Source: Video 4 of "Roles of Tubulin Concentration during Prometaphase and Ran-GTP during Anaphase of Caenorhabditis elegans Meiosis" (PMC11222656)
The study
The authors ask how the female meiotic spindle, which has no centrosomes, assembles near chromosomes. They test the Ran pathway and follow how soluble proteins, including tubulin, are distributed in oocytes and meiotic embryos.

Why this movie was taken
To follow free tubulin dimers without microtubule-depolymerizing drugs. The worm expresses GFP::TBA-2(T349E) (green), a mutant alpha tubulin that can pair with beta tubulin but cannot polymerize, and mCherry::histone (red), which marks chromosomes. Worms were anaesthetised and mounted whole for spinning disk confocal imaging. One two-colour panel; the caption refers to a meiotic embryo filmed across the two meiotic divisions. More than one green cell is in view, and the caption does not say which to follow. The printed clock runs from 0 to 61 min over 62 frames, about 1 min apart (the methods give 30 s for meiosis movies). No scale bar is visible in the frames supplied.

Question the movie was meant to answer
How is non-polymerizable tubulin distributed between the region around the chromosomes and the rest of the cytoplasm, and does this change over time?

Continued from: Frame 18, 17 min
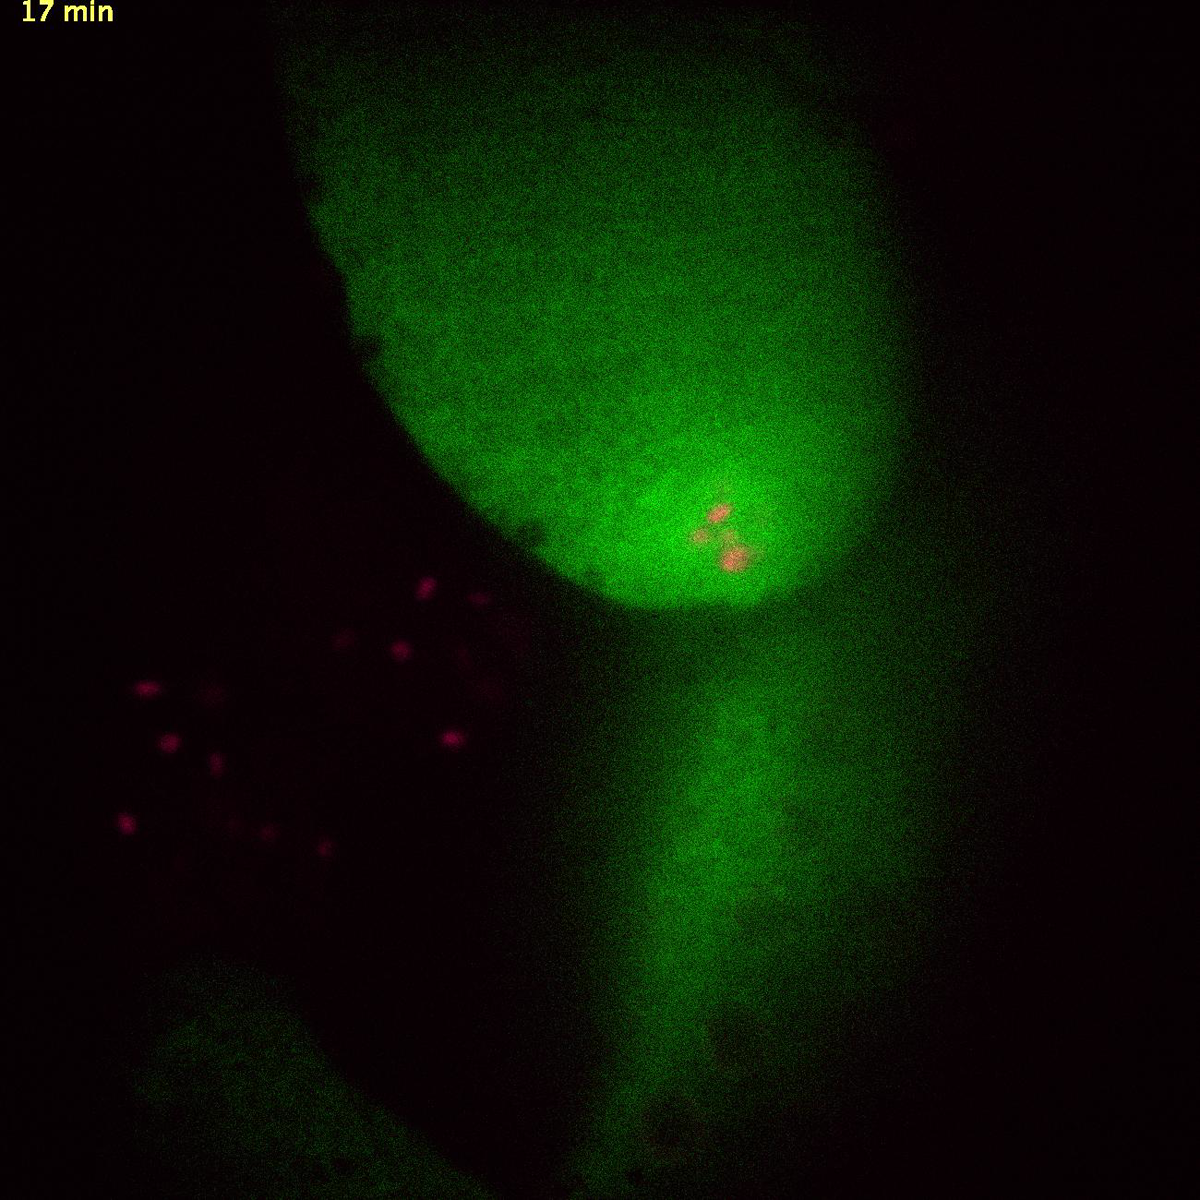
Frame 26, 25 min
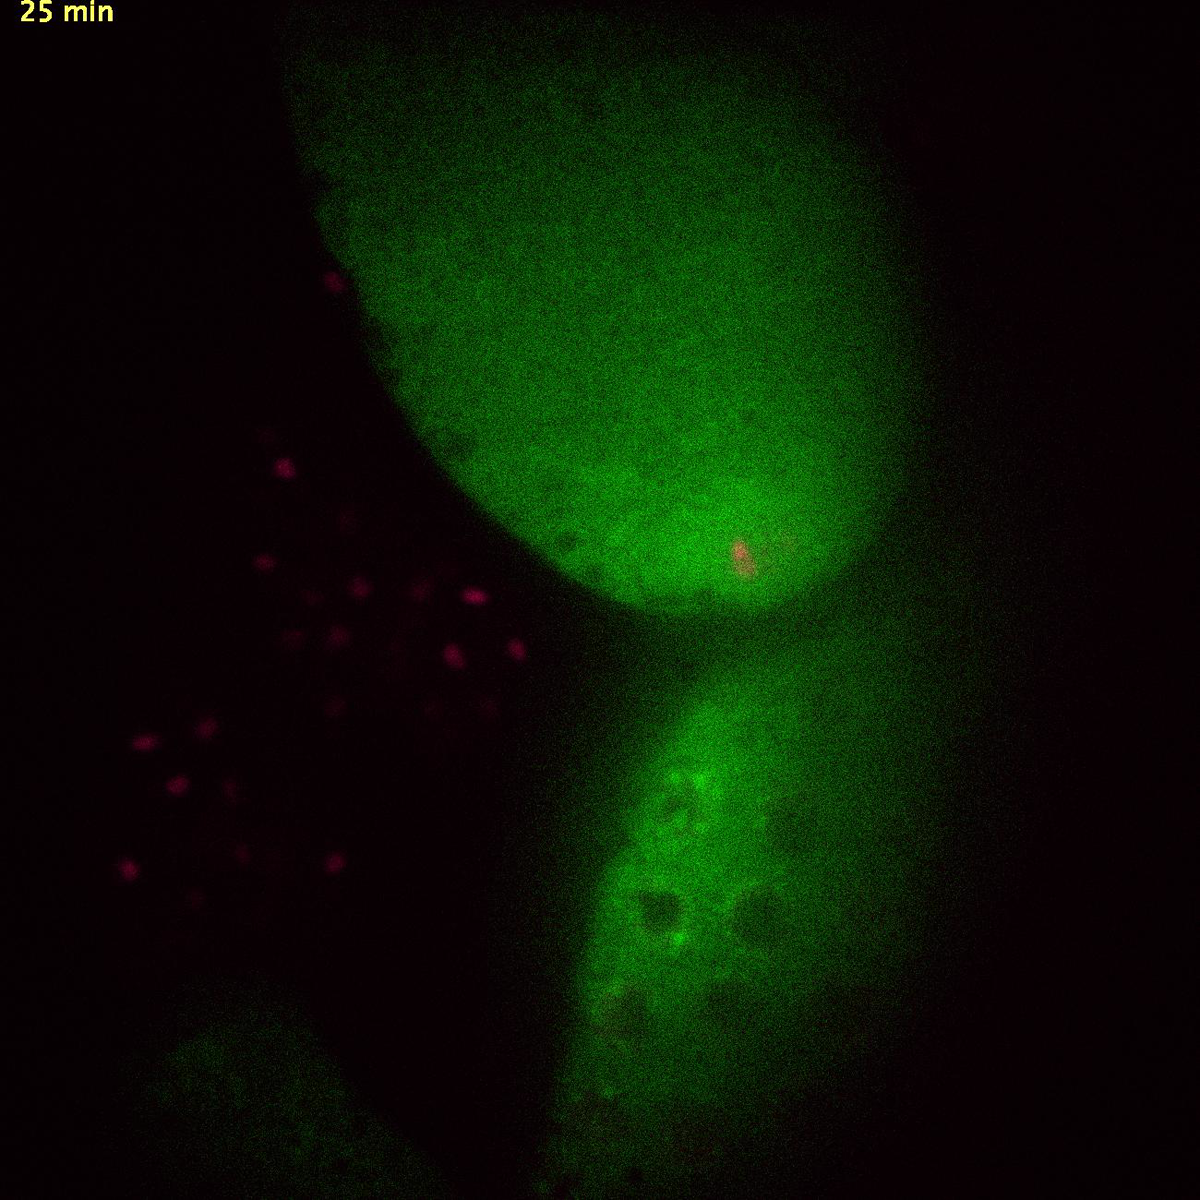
The bivalents are probably still on the meiosis I spindle, which is changing orientation or entering a more compact stage. They open again into about six masses by 18–20 min, so the narrowing at 17 min was mainly a change of view, not lasting compaction. By 24 min they draw into a tighter group of perhaps seven or eight masses; the extra ones could be homologues resolving, but no two sets move apart. A minute later only a short bar and a faint neighbour remain. This could be a plate edge or an early anaphase set, but sperm and germline nuclei also come into focus, so a focal shift may be enough.

Free tubulin stays enriched around the bivalents until 24 min, even as they spread and regroup. The zone looks weaker at 25 min although the bar of chromosomes is sharp; the new plane still leaves real dispersal unproven. The germline nuclei still exclude dimer, and bright GFP foci now appear beside some of them. Germ granules, which sit on the nuclear pores of germline nuclei in other work [PMC12050070], would lie in this position, but nothing here marks them.

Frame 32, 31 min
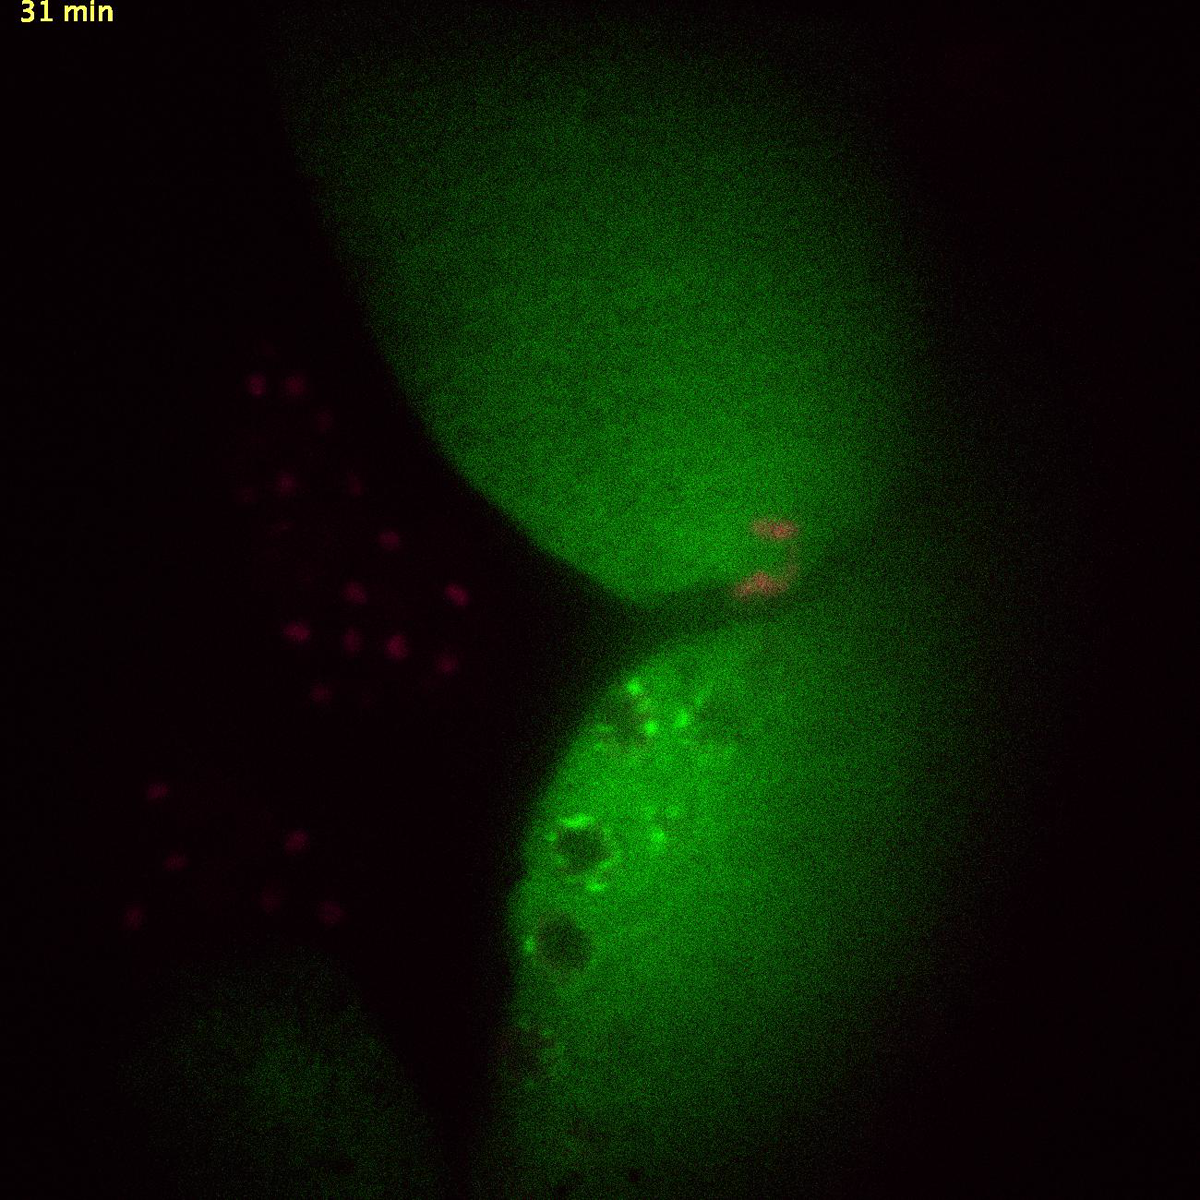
The embryo enters anaphase I, the first clear chromosome segregation in this movie. The short bar of 25–26 min opens by 27–28 min into a group with open gaps, forms an H by 29 min, and resolves into two roughly parallel sets that move farther apart through 31 min. The homologues are therefore probably separating along an axis nearly perpendicular to the cortex. The outer set lies at the cell edge, where it could enter the first polar body, but no extrusion is visible. Faint histone still joins the sets on one side, perhaps late-separating chromatin.

The free-tubulin zone weakens as the sets part, with no obvious enrichment between them by 31 min. Most of this fall comes from 29 to 31 min, when the excess around the chromosomes drops by more than half. Its concentration may fall at anaphase, but the whole embryo dims while the germline brightens, so a focal shift also contributes.

Several GFP foci now surround single germline nuclei, too many for a centrosome pair, so germ granules or aggregates are likelier.

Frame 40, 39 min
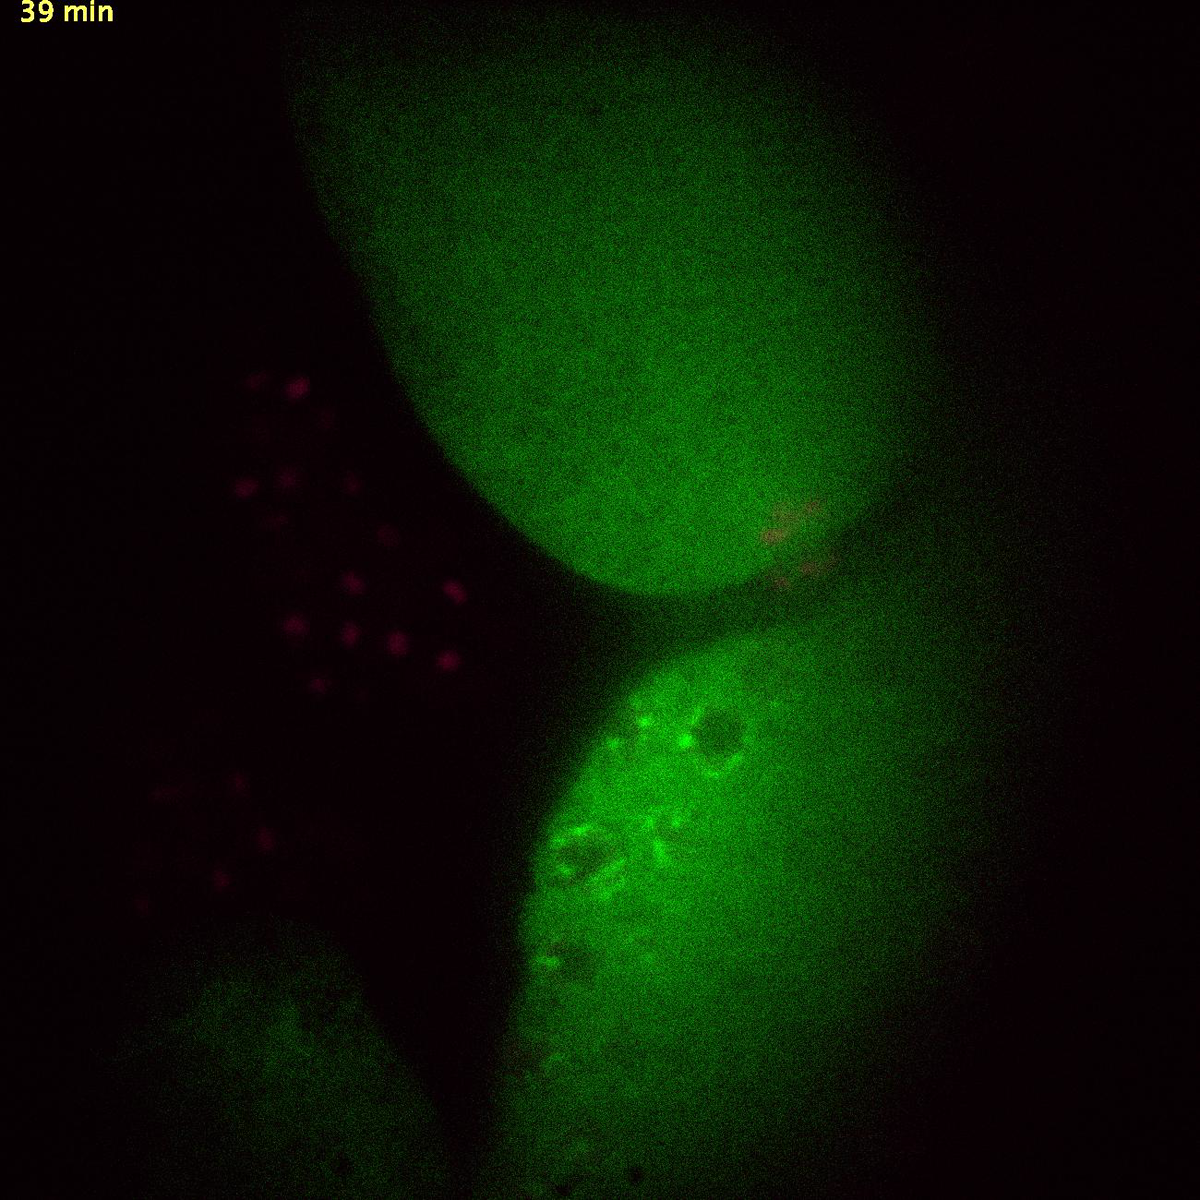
The embryo is probably extruding its first polar body, as cortical contraction and membrane ingression follow anaphase I. Its cortex buckles by 32 min and a rounded cytoplasmic lobe bulges beside the outer histone set by 34 min. The sets move to about twice their 31 min spacing, while a tubulin-poor cleft opens between them and by 36 min reaches in from the surface, as expected of a furrow cutting off the outer set. Before the cleft meets the surface, packed microtubules between the sets could also displace free dimer, since the mutant tubulin cannot join them.

By 38 min the cortex is smooth and domed again. The outer set lies just beyond it and the retained set just inside, now closer together. Final scission is not visible, and a focal shift between 36 and 38 min, seen in the germline nuclei, could contribute to this change.

Free tubulin forms no clear zone around the retained chromosomes at 33 min, when that set is still sharp, or later through 39 min, when it is faint. Loss of enrichment by late anaphase I is therefore not just defocus of the chromosomes. Whether enrichment returns for meiosis II remains untested.

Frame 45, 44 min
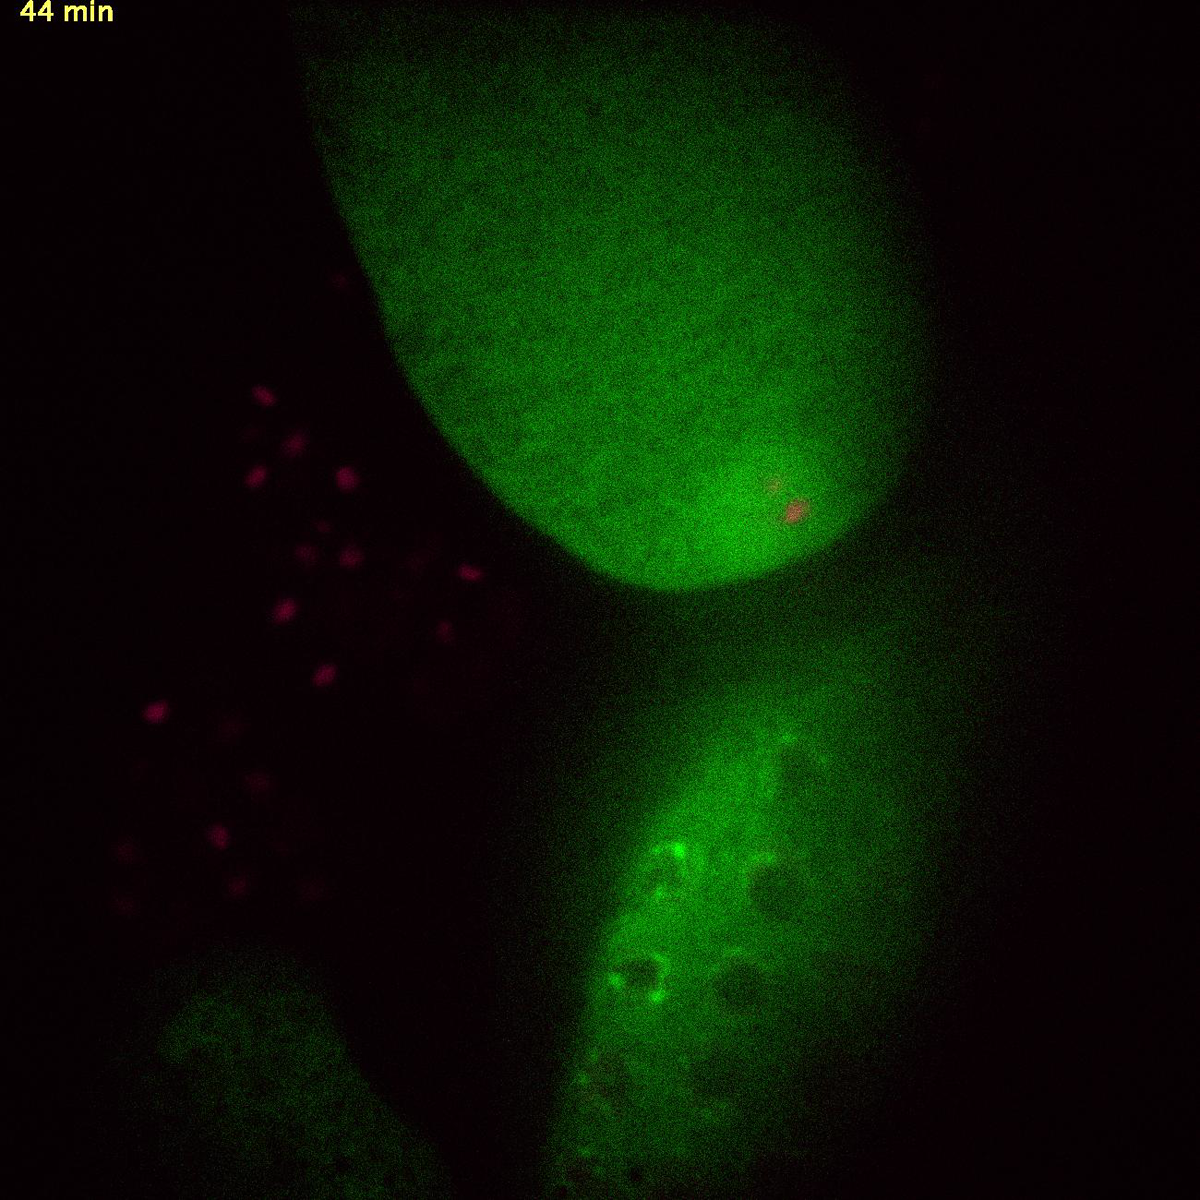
The embryo is probably entering meiosis II, rebuilding a spindle region around the chromosomes it kept. From 40 to 42 min those chromosomes appear as two compact masses inside the cortex. Histone reappears just outside them at 42 min, consistent with a first polar body, though scission remains unseen.

Free tubulin begins to gather around the retained chromosomes by about 42 min. The zone is clearer at 43 min, although the chromosomes have left focus and the neighbour's nuclei hardly change, so the initial rise is unlikely to be just a focal shift. Its stronger contrast at 44 min is less certain, because the neighbour's nuclei change abruptly then.

Enrichment that weakens through anaphase I and returns for the next division suggests cell-cycle control. The zone extends well beyond the chromosomes, which lie off-centre within it, arguing against simple binding to chromatin. Ran signalling or renewed organelle exclusion could contribute; neither is shown here.

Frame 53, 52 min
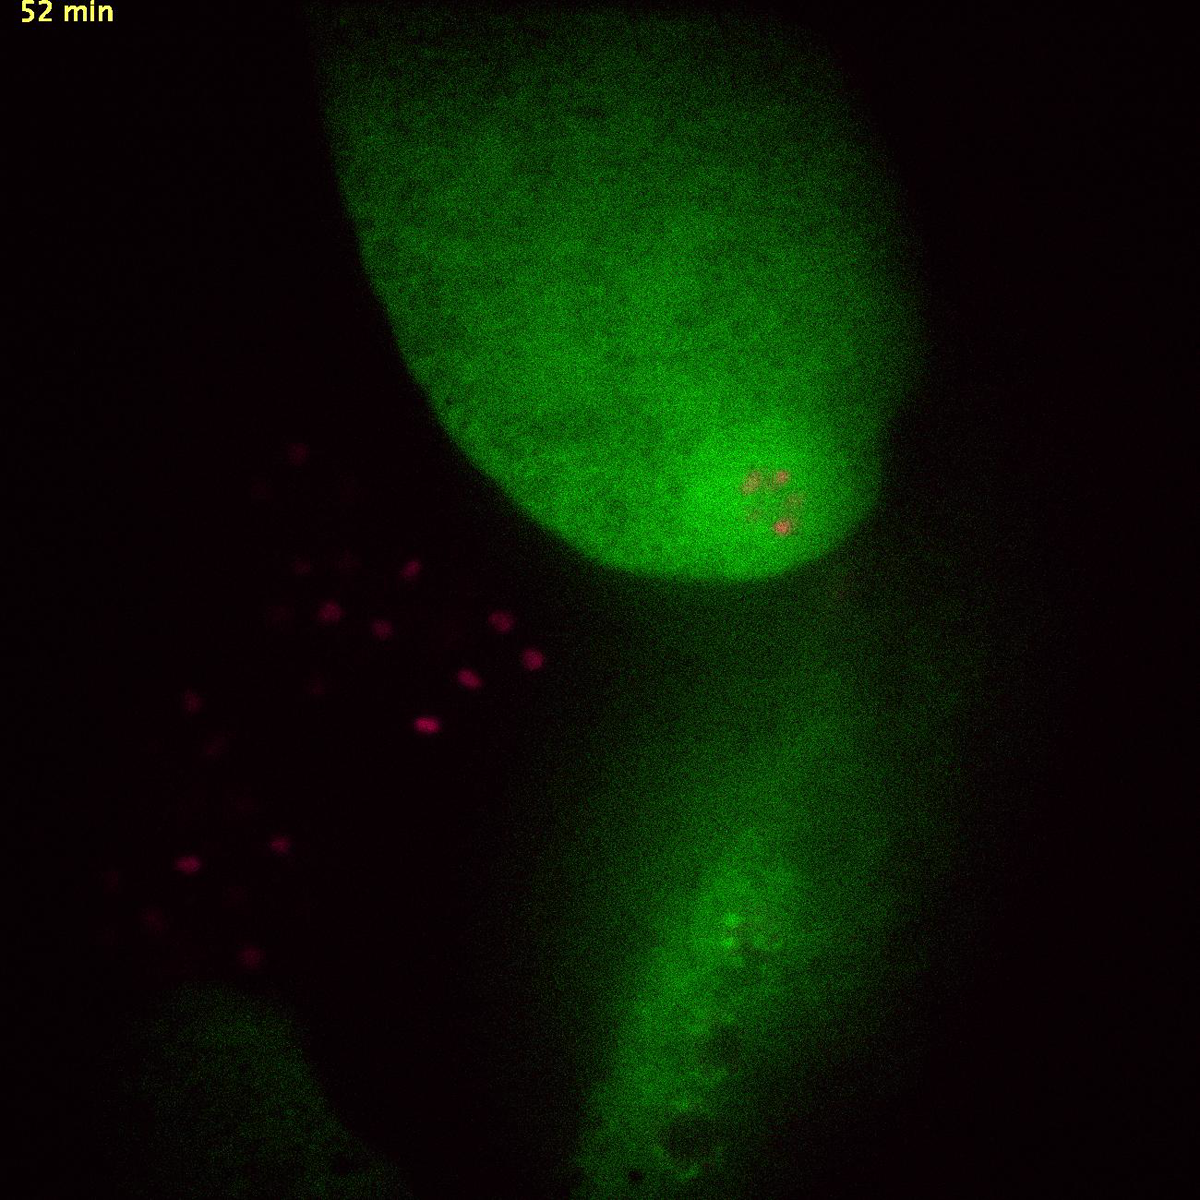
The embryo is probably holding its retained chromosomes on a forming or metaphase meiosis II spindle. Two masses at 44 min open into three by 45 min, then regroup repeatedly before showing about five in a loose ring at 52 min. Six sister-chromatid pairs are expected, so this could be a plate seen nearly end-on with one pair hidden. The changing groups suggest spindle turning or slight focal drift; they never become two sets moving steadily apart.

Free tubulin stays concentrated around the chromosomes throughout. The plane jumps at 44–45 min, but the sperm pattern then holds nearly constant while the zone persists, so the return of enrichment after anaphase I is now better supported. The zone remains broad and filament-free, and its cause is still open.

Faint histone just outside the cortex is consistent with the first polar body. The cortex beside the spindle region indents at 52 min, perhaps early contractility before anaphase II or external squeezing.

